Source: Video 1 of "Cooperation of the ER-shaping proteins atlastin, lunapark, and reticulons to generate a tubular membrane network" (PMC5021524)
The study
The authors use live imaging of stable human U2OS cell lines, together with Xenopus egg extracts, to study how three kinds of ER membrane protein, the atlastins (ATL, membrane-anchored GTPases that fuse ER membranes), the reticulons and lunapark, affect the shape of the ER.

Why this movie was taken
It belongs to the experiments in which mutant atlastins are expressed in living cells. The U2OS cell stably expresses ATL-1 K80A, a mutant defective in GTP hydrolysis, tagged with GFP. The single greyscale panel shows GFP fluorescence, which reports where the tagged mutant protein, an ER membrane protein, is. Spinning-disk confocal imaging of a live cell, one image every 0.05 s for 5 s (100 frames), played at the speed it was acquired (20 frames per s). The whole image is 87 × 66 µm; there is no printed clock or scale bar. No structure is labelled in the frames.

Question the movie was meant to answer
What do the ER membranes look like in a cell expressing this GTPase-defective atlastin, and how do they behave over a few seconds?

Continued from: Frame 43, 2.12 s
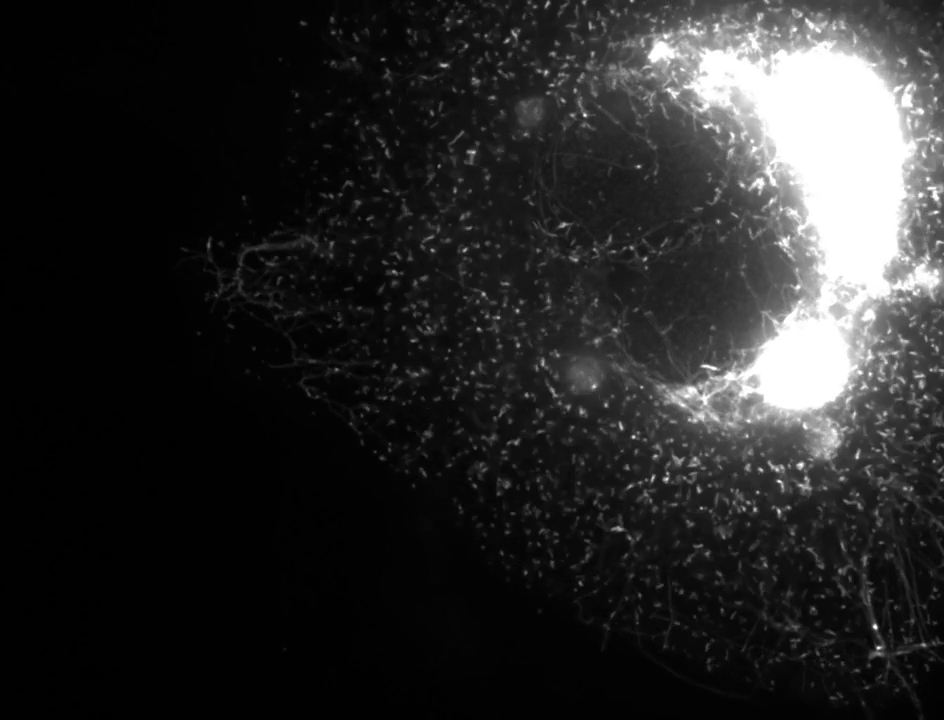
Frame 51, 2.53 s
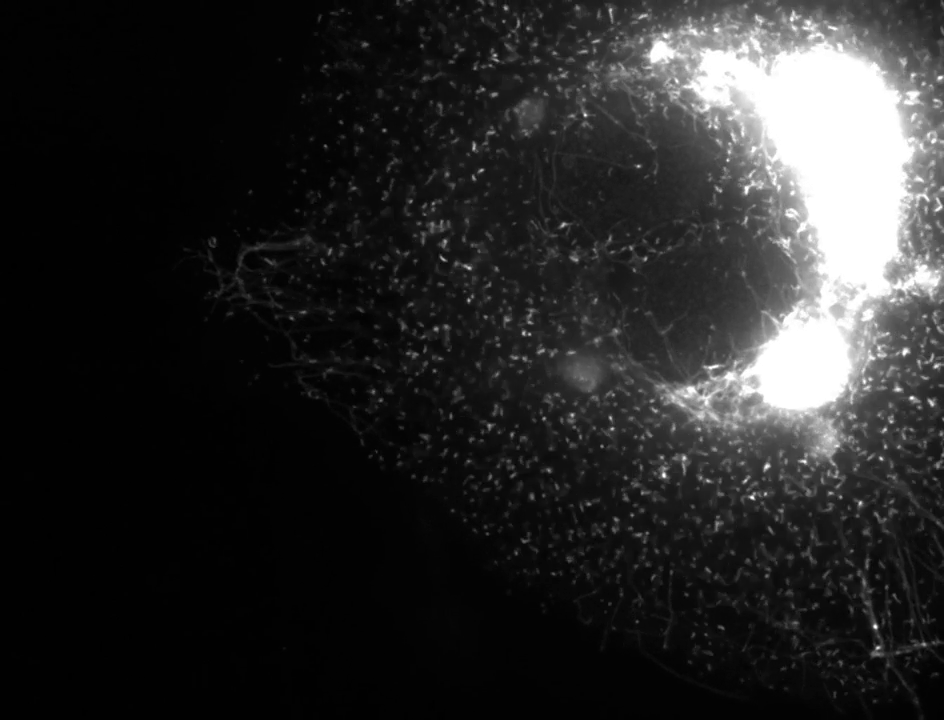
The ER stays divided halfway through the recording, and its attached stretches keep pivoting without coming loose. The bright stretch above the branched patch remains bright and in place at every image, levelling out by 2.27 s and tilting the other way by about 10 degrees by 2.42 to 2.53 s. A slow swing of this kind, with strands still running to the branches beneath, fits a tubule held near its ends and bent by thermal motion.

To the right of the smaller mass's hazy patch, a long curved tubule is easier to follow from 2.27 s than at 2.12 s. Part of its course was already visible, so it probably flexed into focus rather than being built by fusion.

Free rods still reshuffle at every image: a row below that mass at 2.17 s is gone by 2.27 s. After 2.5 s, their lengths show no clear trend, and their density changes little once fading of the label is allowed for, so any fusion and breakage must be rare or balanced.

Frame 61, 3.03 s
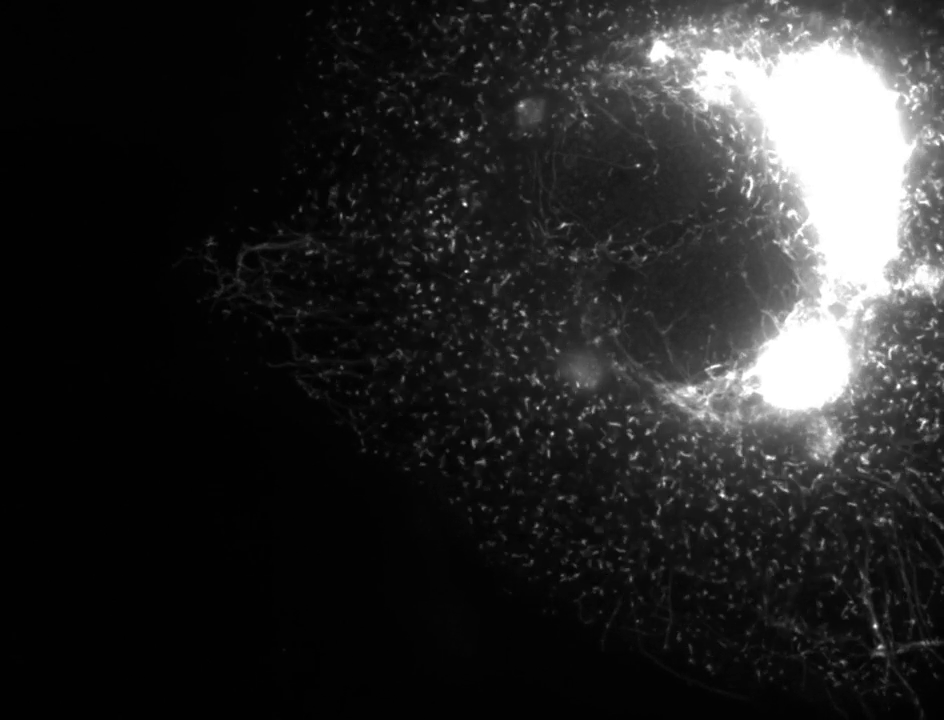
The ER remains divided, and attached membrane keeps bending in place. The bright stretch above the branched patch is visible at every image and steepens by about 25 degrees between 2.58 and 3.03 s, still joined by thin strands to the patch. Its slow, continuous swing is what a tubule held at its ends should show.

Between the nucleus and the larger mass, another bright piece can be followed image by image from about 2.6 to 3.03 s while its outline varies. Across this narrow space, membrane keeps much more of its pattern from one image to the next than in the open cytoplasm, so fragments here are probably slowed by crowding or by links to nearby membrane. In the open cytoplasm, rods still reshuffle at every image and none of their alignments lasts.

The curved tubules to the right of the hazy patch are more distinct at 3.03 s, but their courses were already visible, so flexing into focus explains this better than new fusion. The branched patch and the lower-margin junction persist.

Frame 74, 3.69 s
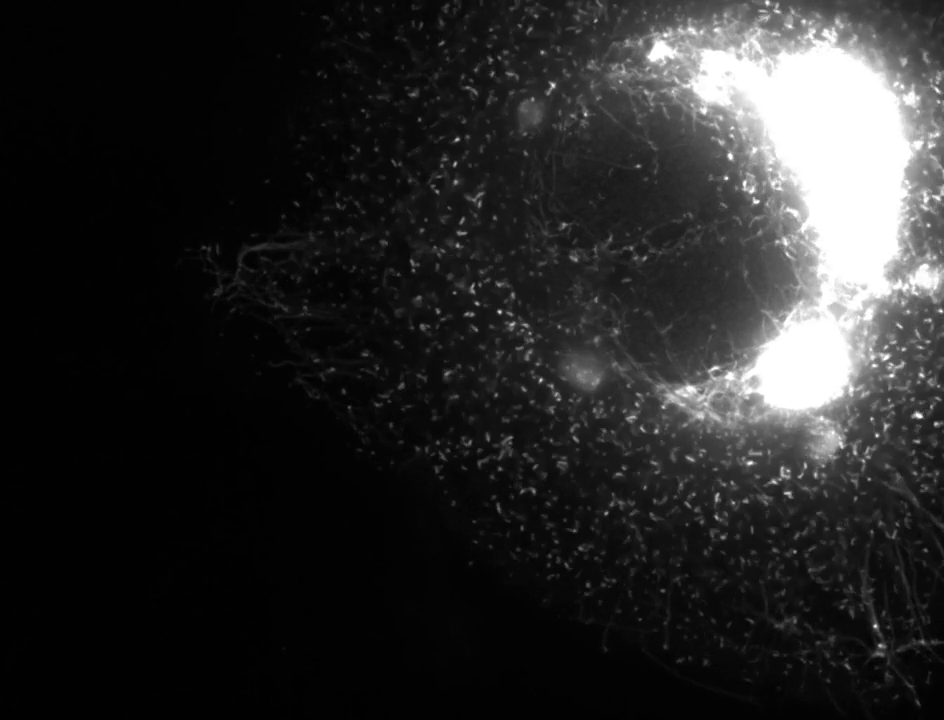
The ER remains divided, but at the cell tip a rod now appears to separate from attached membrane. Until 3.54 s, bright rod-like arms swing at the end of a thin tubule there. By 3.64 s a rod just under a micrometre long lies about 1.3 µm from the tubule's end with a dark gap between them, and it is still apart at 3.69 s. It may have broken off or undocked from the tubule end; a passing fragment that briefly overlapped it would look similar.

Elsewhere, surviving tubules flex reversibly. The curved tubules to the right of the hazy patch, distinct at 3.03 and 3.13 s, fade partly from view, and by 3.69 s mainly the stretch farther from the patch is clear. One arm of the lower-margin junction has bowed by roughly half a micrometre since about 2.4 s, while the junction itself stays in place. The branched patch keeps its gaps.

Free rods still reshuffle throughout. In the lower cytoplasm, several form an open arc at 3.69 s that was not evident at 3.59 s, most simply a chance alignment. Between the nucleus and the larger mass, bright pieces still occupy the same spot, though they can no longer be told apart individually.

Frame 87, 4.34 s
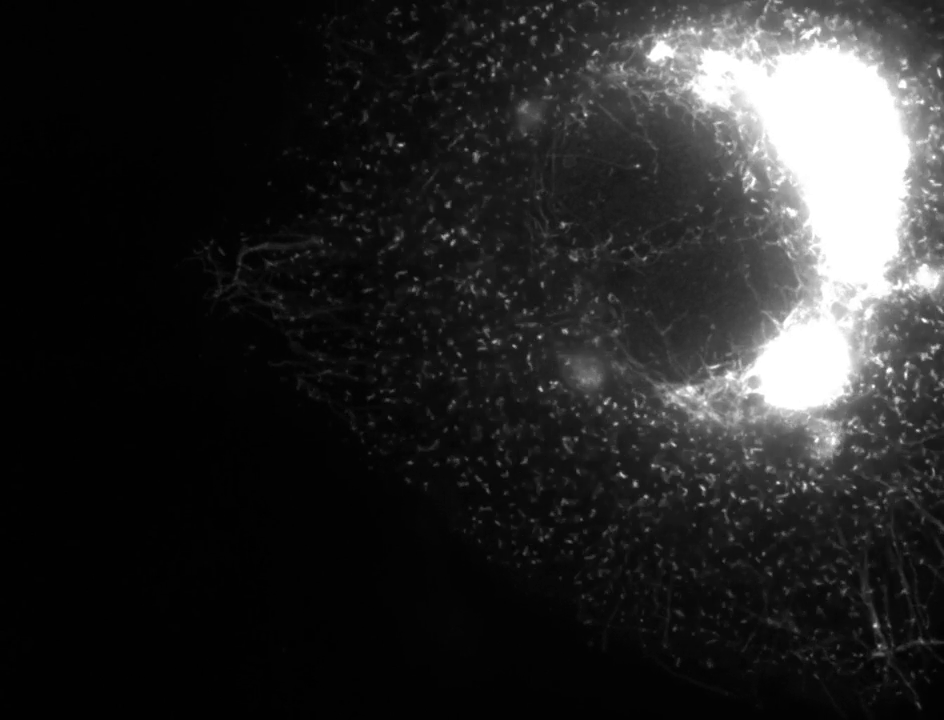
The ER remains divided, and the rod that separated at the cell tip now behaves as a detached fragment. From 3.69 to 4.34 s it stays clear of the tubule end by about 1.3 to 1.5 µm, turning and shifting by roughly 0.15 µm per image. It can be followed because pieces are sparse and slow here, probably confined by the thin edge of the cell, whereas rods deeper in the cytoplasm cannot. The dim end of the tubule stays behind, so attached membrane can evidently end close to a fragment without the two rejoining over this time.

Anchored membrane still bends without being rebuilt. The curved tubules to the right of the hazy patch, partly lost from view at 3.69 s, are traceable again over a longer stretch by 4.04 to 4.14 s, along their earlier course, which makes a lost connection there less likely. The branched patch keeps its gaps and the lower-margin junction its place.

The arc of free rods seen at 3.69 s is unrecognisable by 3.79 s. In the gap between the nucleus and the larger mass, bright pieces instead keep occupying about the same spot, so this narrow space often restrains fragments, by confinement or links to nearby membrane.

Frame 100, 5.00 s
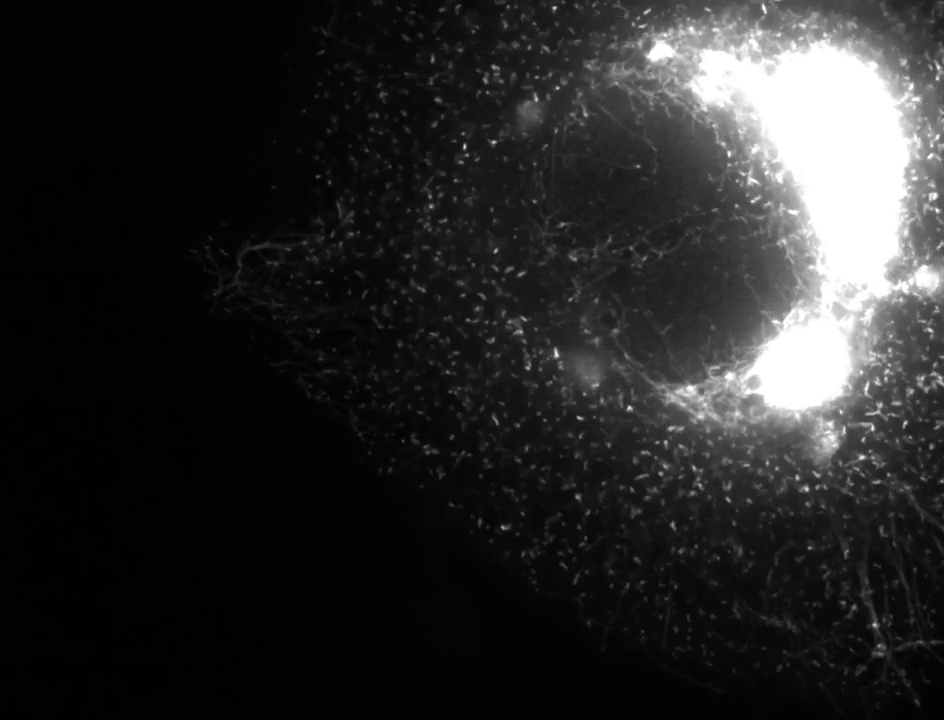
The ER ends the recording much as it began: free fragments still tumble through the cytoplasm, and anchored membrane bends without being rebuilt. At the cell tip, the separated rod remains apart to 5.00 s, about 1.3 to 2 µm from the tubule end, so it has now stayed free for over a second without rejoining. The broad band beside it looks thinner toward its inner end by 5.00 s, but its main branches keep their general course, so the tubules there probably flexed or shifted through focus. The branched patch and lower-margin junction persist.

Beneath the round patch flanking the nucleus, a bright cluster stays close to one spot from 4.44 to 4.65 s while changing shape, then is not identifiable by 4.80 s. It could be brief docking or local trapping, but it leaves no lasting tubule.

Over 5 s, free rods show no clear trend in length, and little in density once fading of the label is allowed for, consistent with the mutant atlastin blocking productive fusion. Rare or balanced fusion remains possible. Proving disconnection would need photobleaching, and attributing it to the mutant would need a control cell.

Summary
A normal ER stays one connected network because atlastins use GTP to tether and fuse tubules, replacing junctions that are lost. In this cell, which expresses ATL-1 K80A, the peripheral ER was already mostly short rods at 0.00 s, so the movie mainly shows a steady state rather than the breakup. By 0.10 s most rods could no longer be matched, and they kept moving independently until 5.00 s, probably by thermal motion: those still matchable had shifted about 0.25 µm in 0.05 s. Chance alignments (0.71, 1.01 and 3.69 s) vanished within a few images, and none became a lasting tubule.

A second, anchored population persisted at the cell tip, around and across the nuclear region, beside the smaller mass and at the lower margin. It flexed, with curved tubules partly fading at 3.69 s and returning by about 4.1 s, but showed no clear rebuilding. At the cell tip, a rod appeared to separate from a tubule end at about 3.6 s and stayed apart to 5.00 s. The large bright masses stayed in place. The brightest rods lost roughly a third of their signal and the tubules over half; the tip band did not widen, so bleaching is likely, which limits late comparisons of density.

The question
The movie answers this partly. How the membranes look is clear: well over a thousand short rods and dots in one plane instead of a polygonal mesh, with a few surviving tubules and huge masses. How they behave is also clear: after one image, 0.05 s, free regions keep only about a fifth of their pattern, while the nuclear band, the branched patch and the lower margin keep over four fifths.

Physical disconnection and absence of fusion are inferred, since most rods cannot be tracked and rare or balanced fusion would be missed. With one cell, no control and no second ER marker, the movie cannot show that the mutant caused this. The paper's Video 2, another cell of this line, has more long tubules among its fragments, so the severity varies.

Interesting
1. Some tubules survive. Branched ER persists for 5 s at the cell tip, nuclear region and lower margin. Cytoskeletal anchoring or residual endogenous atlastin may protect it. In other work, loss of atlastin gives long unbranched tubules (PMC6628656), while inhibiting it can fragment the network (PMC5021519). Persistence is certain; the cause is a guess. Imaging microtubules with a luminal ER marker, then depolymerising the microtubules, would test anchoring; staining endogenous atlastin would test the alternative.

2. Fragments stay rod-shaped. Typical pieces are about half a micrometre to one micrometre long, rarely two, with few obvious round vesicles, so curvature proteins may stabilise them. I am fairly sure of the shape, unsure of the mechanism. Electron microscopy, reticulon imaging and reticulon depletion would test it.

3. One rod seems to leave a tubule end. At the cell tip, rods swing on the end of a thin tubule until about 3.5 s; by 3.64 s a rod lies about 1.3 µm away and does not rejoin. The separation is clear in the images, but breakage, undocking and a passing fragment cannot be told apart. By contrast, a bright stretch beside the smaller mass pivots in place for all 5 s, joined by thin strands to the branched patch. Fast volumetric imaging with a luminal marker, and photobleaching to see whether signal drains from neighbours, would distinguish linked from detached membrane.

